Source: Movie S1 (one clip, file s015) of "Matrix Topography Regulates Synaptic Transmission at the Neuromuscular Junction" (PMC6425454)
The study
The authors grow mouse muscle cells (primary myoblasts or the C2C12 line) into myotubes on Matrigel-coated poly(urethane acrylate) substrates that are flat or have grooves 200 or 1600 nm wide. Mouse brain neural stem cells are then plated on the myotube layer and cocultured for about 7 days; control cultures have no neural stem cells.

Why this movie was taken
It is part of the functional tests, in which cultures are filmed and treated with glutamate (an excitatory neurotransmitter) or curare (a blocker of acetylcholine receptors). Unsure for this clip: muscle cell type, substrate, drug, time of addition, and whether neural cells are present. Single panel, light microscopy on an inverted microscope with a colour camera; no fluorescent marker, so colour reports nothing specific. Recording was stated as 30 frames per second, but many frames in this file are repeats. A small clock is printed at top right; no scale bar is given.

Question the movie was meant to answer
Is there any movement in the culture, where, and does it change during the recording?

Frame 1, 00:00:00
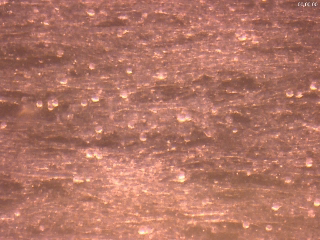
Myoblasts have built a dense muscle sheet here: they normally stop dividing, fuse end to end into multinucleate myotubes and assemble sarcomeres. The fine, nearly parallel striations across the field suggest that the myotubes share one long axis, so any shortening should pull mainly along it. Grooves could impose that order, but crowded myotubes also align locally on flat surfaces, so the frame does not identify the substrate.

In a working coculture, motor neurons derived from the stem cells would release acetylcholine onto nicotinic receptors. The myotube would then depolarise, its voltage sensors would open ryanodine receptors, and calcium from the sarcoplasmic reticulum would let myosin pull on actin. Glutamate should act upstream, by exciting neurons, whereas curare blocks the muscle receptor. Cultured myotubes can also twitch without nerve, so movement alone would not prove innervation.

At clock zero the sheet looks continuous, with darker bands that may be thinner regions or gaps between bundles. Rounded, refractile cells sit on it singly or in small clusters; they could be neural cells, unfused myoblasts or dying, detaching cells, and without a marker I cannot choose. I can trace no definite neurites. A single frame cannot show whether the muscle is contracting or resting.

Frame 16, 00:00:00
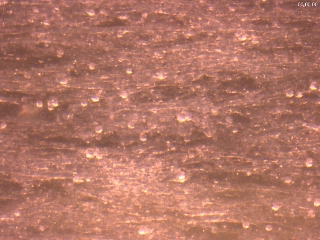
Several myotubes are already twitching, although the movement is almost too small to see. Within about 0.4 seconds, one myotube near the far side of the sheet, one passing the single rounded cells into the central dark patch and one just beside the lower dark band all shift along their own axis. In the first two, opposite ends move toward each other about a still middle, which is what sarcomere shortening should do and what drift cannot do. Each end travels only about a twentieth to a tenth of a rounded cell's width.

The likely sequence is a membrane action potential, calcium release and brief cross-bridge cycling. The rest of the sheet stays in place, so each active myotube pulls mainly on itself and little force spreads sideways. Most rounded cells hardly move, which makes them poor strain markers: they sit on the sheet without following the myotube below. Twitching this early shows functional sarcomeres, but not whether nerve or the myotube itself started it.

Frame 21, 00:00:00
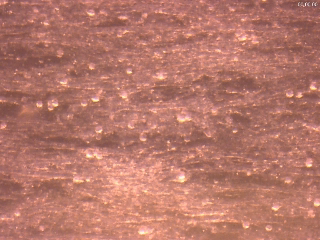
The first twitches relax at different speeds. The myotube near the far side and the one beside the lower dark band have returned to their starting positions within about a third of a second, whereas the one passing the single rounded cells is still nearly as short as before. Relaxation requires the sarcoplasmic reticulum to pump calcium back so that cross-bridges detach, so the slower myotube may clear calcium more slowly or have fired later or twice; the views, about three per second, cannot distinguish these.

The three do not behave as one unit, which argues against a tug on the dish. The rounded pair beside the lower dark band and most of the sheet keep their places. The whole field brightens slightly, but lighting cannot pull the ends of single myotubes together. Twitches this brief fit ordinary excitation-contraction coupling, and nothing yet reports whether acetylcholine triggered it.

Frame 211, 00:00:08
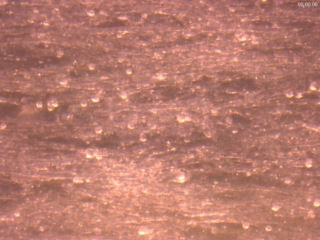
Individual myotubes beat repeatedly and each keeps its own rhythm over these six seconds. The one passing the single rounded cells shortens about every 1.1 seconds (six times), and one along the fine curved striation next to it shortens every 1.6 seconds (four times), its two ends converging by just over one percent of the distance between them. The myotube beside the lower dark band twitches five times, irregularly. The far-side myotube, and a long one on the bright striation leading to the elongated bright body, move faster than once a second, too fast for about three views per second to give a reliable rate.

Neighbours a few cell widths apart are not synchronised, so they are probably neither electrically coupled to one another nor driven by one shared command. Primary mouse myotubes are known to contract without nerve, with slow rhythms linked to acetylcholine receptors that may be opened by the muscle's own transmitter, and faster ones to sodium, calcium and calcium-activated potassium currents (PMC6190753). Several motor neurons firing independently could produce the same pattern.

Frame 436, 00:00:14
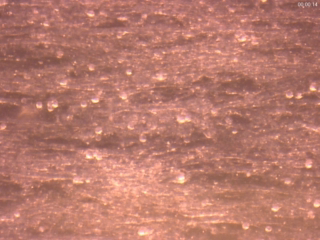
One myotube stops while others beat on. The myotube beside the lower dark band pauses for four seconds after its twitch at 6 seconds, makes one large, slow contraction lasting about a second and a half from 10.3 seconds, relaxes, and does not move again in this interval. The longer pull could come from repeated firing that adds calcium before it is cleared, or from slow calcium removal. Silence after it would fit loss of excitability or fatigue, but these are guesses.

The myotube along the curved striation shortens five more times, about 1.6 seconds apart, and makes its largest contraction at 14 seconds, when its ends converge by nearly three percent. The one passing the single rounded cells also twitches five times. Their continued beating shows that the silence belongs to one myotube, not to the dish. The whole field slips slightly across the myotube axis, which is drift. No change in lighting or loose cells marks a drug addition.

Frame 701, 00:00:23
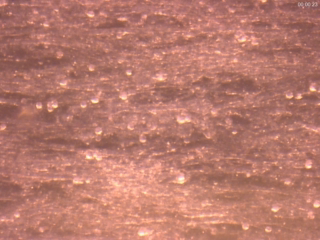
The remaining active myotubes slow down. The one passing the single rounded cells beats about every 1.3 to 1.6 seconds until 19 seconds, and is next seen short at 22.7 seconds; its movement also grows. The one along the curved striation is seen to shorten only at 16.2 and 19.5 seconds, after keeping a 1.6-second rhythm, though a beat falling between views could be missed. The myotube beside the lower dark band stays silent, while the far-side and bright-striation myotubes keep oscillating.

Fewer but larger beats could mean that more calcium is reloaded into the sarcoplasmic reticulum between them, or that the membrane takes longer to reach threshold. A lower rate of nerve firing would also slow the beat. Curare need not spare nerve-free twitching, because acetylcholine receptors may help pace it (PMC6190753), but no dish-wide arrest occurs and nothing marks a drug's arrival. The whole field continues to drift slightly.

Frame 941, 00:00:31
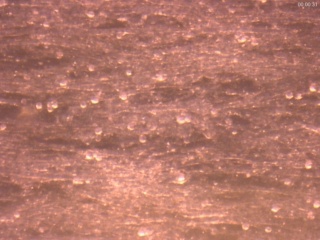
At least four myotubes remain active, at different rates. The one along the curved striation shortens at about 24.0, 26.4 and 28.7 seconds, and the one passing the single rounded cells at 25.1, 26.7 and 30.0 seconds; the latter now stays short in two successive views on some beats, so its contraction lasts longer than at the start. Slower calcium reuptake or paired action potentials could prolong it. The far-side and bright-striation myotubes continue their faster movement, and the one beside the lower dark band remains still.

The two slow beaters contract at different times although they lie side by side, so one does not appear to trigger the other. The rounded cells show no obvious blebbing or crawling, but half a minute is too short to judge their health or identity. From about 31 seconds the whole field dims slightly. A lighting change explains that best, and there is no matching halt or burst in the muscle.

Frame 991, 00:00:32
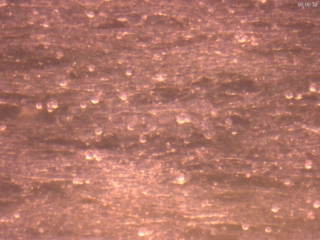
Two neighbouring myotubes contract one after the other within this second and a half. The one along the curved striation draws its ends together in one view at about 32.3 seconds and is relaxed in the next; the one passing the single rounded cells then shortens and is still short about 0.3 seconds later. The far-side and bright-striation myotubes also move, while the one beside the lower dark band stays still.

The contrast suggests different contraction kinetics within one sheet: the first completes a twitch in well under 0.7 seconds, whereas the second holds longer. Different myosin isoforms, calcium pumps or numbers of action potentials could account for this, and the movie cannot choose. These views are the full time resolution of the recording, so a beat shorter than a third of a second could still be lost. The whole field is a few percent dimmer than before, with no matching change in the beating.

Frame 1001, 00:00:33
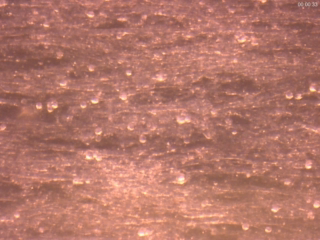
The myotube passing the single rounded cells relaxes: it was short at the start of this fraction of a second and its ends have now moved most of the way back apart. The myotube along the curved striation stays at rest beside it, and the one beside the lower dark band remains inactive.

Mature skeletal fibres, unlike heart cells, are largely uncoupled electrically, and these neighbours behave that way; cultured mouse myotubes can nevertheless synchronise as they mature (PMC6190753), so independence is a finding here and not a rule. Relaxation back to the resting length means that calcium is being removed and the cross-bridges are letting go, so this is a true twitch and not a contracture. The field starts to brighten again, which is lighting: it affects the whole field, whereas the shortening belongs to single myotubes.

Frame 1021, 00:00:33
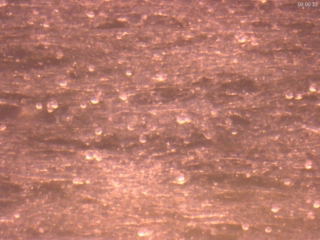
The two slow-beating myotubes rest between contractions: those along the curved striation and past the single rounded cells keep their length in both new views of this fraction of a second. The far-side myotube and the long one on the bright striation still swing along their axes between views. Their ends move oppositely about a still segment, so this is shortening and relengthening and not drift.

The fast pair move at least about once every 0.7 seconds, close to the limit set by three views per second, so their true rate could be higher. In other mouse myotubes, activity faster than once a second has been attributed mainly to membrane sodium, calcium and calcium-activated potassium currents (PMC6190753), but fast nerve firing could look the same. The whole field keeps brightening without any myotube changing its behaviour.

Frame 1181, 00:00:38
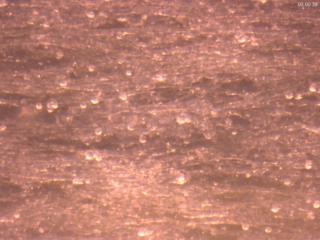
The myotubes keep beating independently for five more seconds. The one along the curved striation shortens at about 35.0 and 37.2 seconds, and the one passing the single rounded cells at about 35.6 and 37.5 seconds, staying short for two views on the second occasion. The myotube beside the lower dark band remains still, and the faster far-side and bright-striation myotubes continue.

No active myotube holds its contraction for seconds. A rapid train from motor neurons, as glutamate might evoke, would refill the cytosol with calcium before it could be cleared and fuse twitches into a longer pull; instead the muscle relaxes between beats about two to two and a half seconds apart. That makes strong, sustained nerve drive unlikely here, though it leaves slow nerve-driven or self-generated twitching possible. The lighting has recovered by about 35 seconds and the beating does not change with it.

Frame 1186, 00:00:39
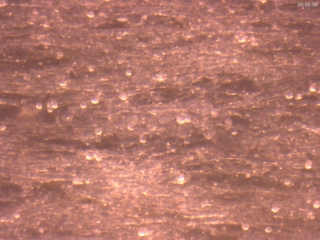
The slow-beating myotubes are at rest in this brief interval: the one along the curved striation and the one passing the single rounded cells both keep their length. Since they have been contracting seconds apart, this is a pause between beats and not an inactive sheet. The myotube beside the lower dark band stays silent, and the far-side and bright-striation myotubes remain within their usual range of movement.

The sheet abruptly darkens, most strongly along one side. Muscle cannot explain it, because calcium release is invisible without an indicator and no structure is displaced. A partial shadow in the light path is more likely, perhaps from someone working above the dish, but no object is visible and it cannot be read as drug addition.

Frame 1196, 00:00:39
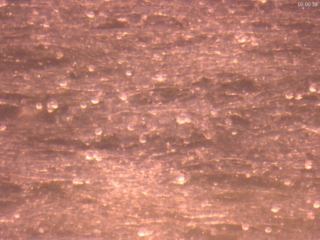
The myotube passing the single rounded cells contracts: its ends are drawn together by over one percent of the distance between them, close to its strongest beat so far. The myotube along the curved striation stays relaxed alongside, so the contraction is again confined to one myotube and needs a trigger local to it, either its own pacemaking or its own nerve contact.

The darkened side of the sheet brightens back to its earlier level within about 0.4 seconds of the shadow's appearance. The apparent paling is therefore the end of a brief shadow. A hand or pipette crossing the light is possible, but no object or moving fluid is visible. The beat falls when it was due, about two and a half seconds after the last one seen, so it need not be a response to whatever caused the shadow.

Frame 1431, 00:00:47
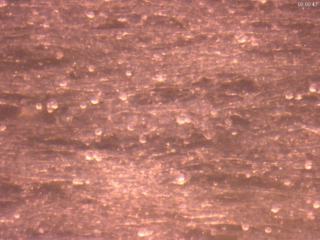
Beating continues after the brief shadow at 39 seconds. The myotube along the curved striation shortens at about 40.8, 43.2 and 46.4 seconds, and the one passing the single rounded cells at 41.9, 44.8 and from 47.1 seconds, when it stays short for two views before relaxing. The fast far-side and bright-striation myotubes keep moving, and the one beside the lower dark band stays silent.

Neither slow myotube shows a clear step in rate after the shadow. If glutamate had been added then, it had not visibly speeded this muscle; in another nerve-muscle coculture glutamate raised contraction frequency at once and tubocurarine stopped contraction at once (PMC7599749). No loose cell is swept along, so delivery is unproven. The lighting is nearly steady until the very end, when one side darkens again just as the last of these contractions relaxes.

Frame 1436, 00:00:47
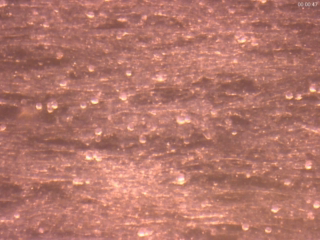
The muscle sheet shows no visible change within this fraction of a second: the rounded cells beside the dark bands and the long striation leading to the elongated bright body keep their spacing along the myotube axis.

The two views are the same image repeated, so this interval is no independent test for a twitch. It catches the myotube that passes the single rounded cells almost fully relaxed from its latest contraction, and the one along the curved striation at rest. One side of the sheet remains shadowed. The pause says nothing about excitability, because beats in these myotubes are two or more seconds apart.

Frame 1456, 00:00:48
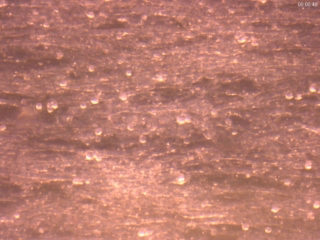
The two slow-beating myotubes both rest in the new views of this interval, about a third of a second apart. The one passing the single rounded cells has fully relengthened after its last contraction, so it has relaxed and is not held in contracture; the one along the curved striation is between beats.

The shadow over one side of the sheet, which lasted about 0.7 seconds, lifts abruptly and brightness returns to its former level. As at 39 seconds, no cell or striation moves with it. Someone reaching across the light is a possible cause, and two similar shadows nine seconds apart make handling of the dish somewhat more likely, but no pipette, fluid movement or swept cell is seen. Whether anything was added must be judged from how the beating develops.

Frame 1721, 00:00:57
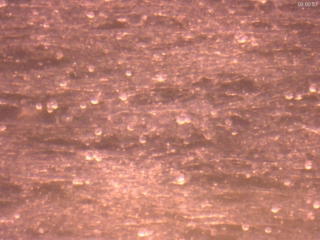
The myotube passing the single rounded cells has stopped beating. It had contracted roughly every two to three seconds, but after its beat ending near 48 seconds it makes none through 57 seconds, and it lies at its relaxed length. The myotube along the curved striation carries on at about 48.7, 51.1, 54.0 and 56.0 seconds, and the faster far-side and bright-striation myotubes also continue.

The stop follows the second shadow closely, which would fit a drug or a disturbance reaching the culture. Yet curare in the dish should act on every nerve-driven myotube, and in another coculture tubocurarine, and even added medium alone, halted contraction in general (PMC7599749). Here one myotube stops while others keep going. The myotube beside the lower dark band also fell silent near 12 seconds with no shadow at all, so spontaneous failure is at least as likely. Both had slowed and prolonged their contractions first, which hints at fatigue, slower calcium clearance or failing excitability. Loss of one nerve input would also be local.

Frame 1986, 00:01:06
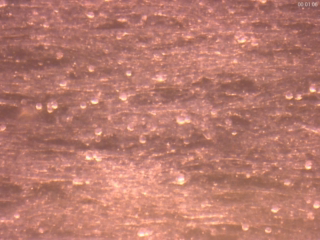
The myotube along the curved striation keeps beating, at about 58.6, 61.0, 62.8 and 64.6 seconds, while the one passing the single rounded cells stays silent. The far-side and bright-striation myotubes continue their faster movement, and the one beside the lower dark band has not resumed.

The steady beat, about two seconds apart, with ends converging by about one and a half percent each time, argues against rising block or fatigue in that myotube. Nine to eighteen seconds after the second shadow, the neighbour's silence has not spread, which favours a cause local to it over a drug acting on the whole dish. A drug arriving unevenly is less likely but not excluded. The silent myotube had missed some four or more expected beats already and now misses several more, so the change is not a chance gap between views. Whether it lost nerve input, excitability or calcium release cannot be told without a stimulus aimed at it.

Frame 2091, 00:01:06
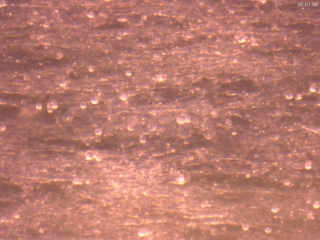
The culture ends the recording with some myotubes active and others silent. The one along the curved striation shortens at about 66.8 seconds and again at about 69 seconds, when it stays short for two views. The far-side and bright-striation myotubes still move at more than about one cycle per second. The ones passing the single rounded cells and beside the lower dark band stay relaxed and still.

Silence in two myotubes beside active neighbours suggests that excitability or drive differs between individual myotubes. In other cultures, immature myotubes often rest at less negative voltages than adult fibres, which leaves many sodium channels inactivated; a small further depolarisation could stop one myotube firing while its neighbour continues. This movie cannot measure voltage, so that remains a guess beside fatigue and loss of a local nerve input. Immature sarcomeres are not the explanation, since both silent myotubes contracted earlier.

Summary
Fused myotubes form a dense sheet sharing one long axis, with rounded cells of unknown identity on top. At least five myotubes twitch, each mainly on its own: opposite ends converge about a still middle in four of them, by roughly one to three percent, too little to notice by eye. Calcium release and myosin pulling on actin are the expected cause. The myotube along the curved striation beats throughout, every 1.6 seconds at first and then mostly every two to three. The one passing the single rounded cells beats about every 1.1 seconds, slows, prolongs its contractions and stops after 48 seconds. The one beside the lower dark band stops after a long contraction at 10 to 12 seconds. A far-side myotube and one on the bright striation move faster than once a second throughout. The whole field also drifts across the axis, about two thirds of it by 23 seconds. Lighting rises at the start, dips at 31 to 35 seconds, and is cut by brief shadows along one side near 39 and 48 seconds.

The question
Yes, the culture moves, in narrow strips along single myotubes, while most of the sheet and most rounded cells hardly move. It also changes: two myotubes fall silent and relax, and two slow down. The second stop closely follows the shadow near 48 seconds, so a drug or handling effect is possible. It is not established, because other myotubes keep beating, the first stop had no shadow and no addition is visible. There is no general arrest as expected from full curare block of nerve-driven muscle, and no clear rise in rate as expected from glutamate. Nor can the movie show whether the beats are nerve-driven, since mouse myotubes also contract without nerve (PMC6190753). Only about three distinct views per second exist, so the fast rates are uncertain and some brief beats are probably missed.

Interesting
1. Neighbouring myotubes keep separate rhythms. Separate nerve contacts or separate pacemaking in each myotube could explain this; confidence in the independence is high, in the cause low. Record calcium faster, then add tetrodotoxin and curare in turn and compare with muscle-only cultures.

2. Both myotubes that stop first beat more slowly and hold their contractions longer. This could reflect fatigue, slower calcium reuptake or failing excitability; two cases give low to moderate confidence. Stimulate silent myotubes with field pulses, acetylcholine and caffeine to find the failing step.

3. The stop near 48 seconds coincides with a shadow, but only one myotube stops. Coincidence seems more likely than a dish-wide drug effect; confidence is moderate. Log each addition, include a medium-only addition, and film longer before and after it.

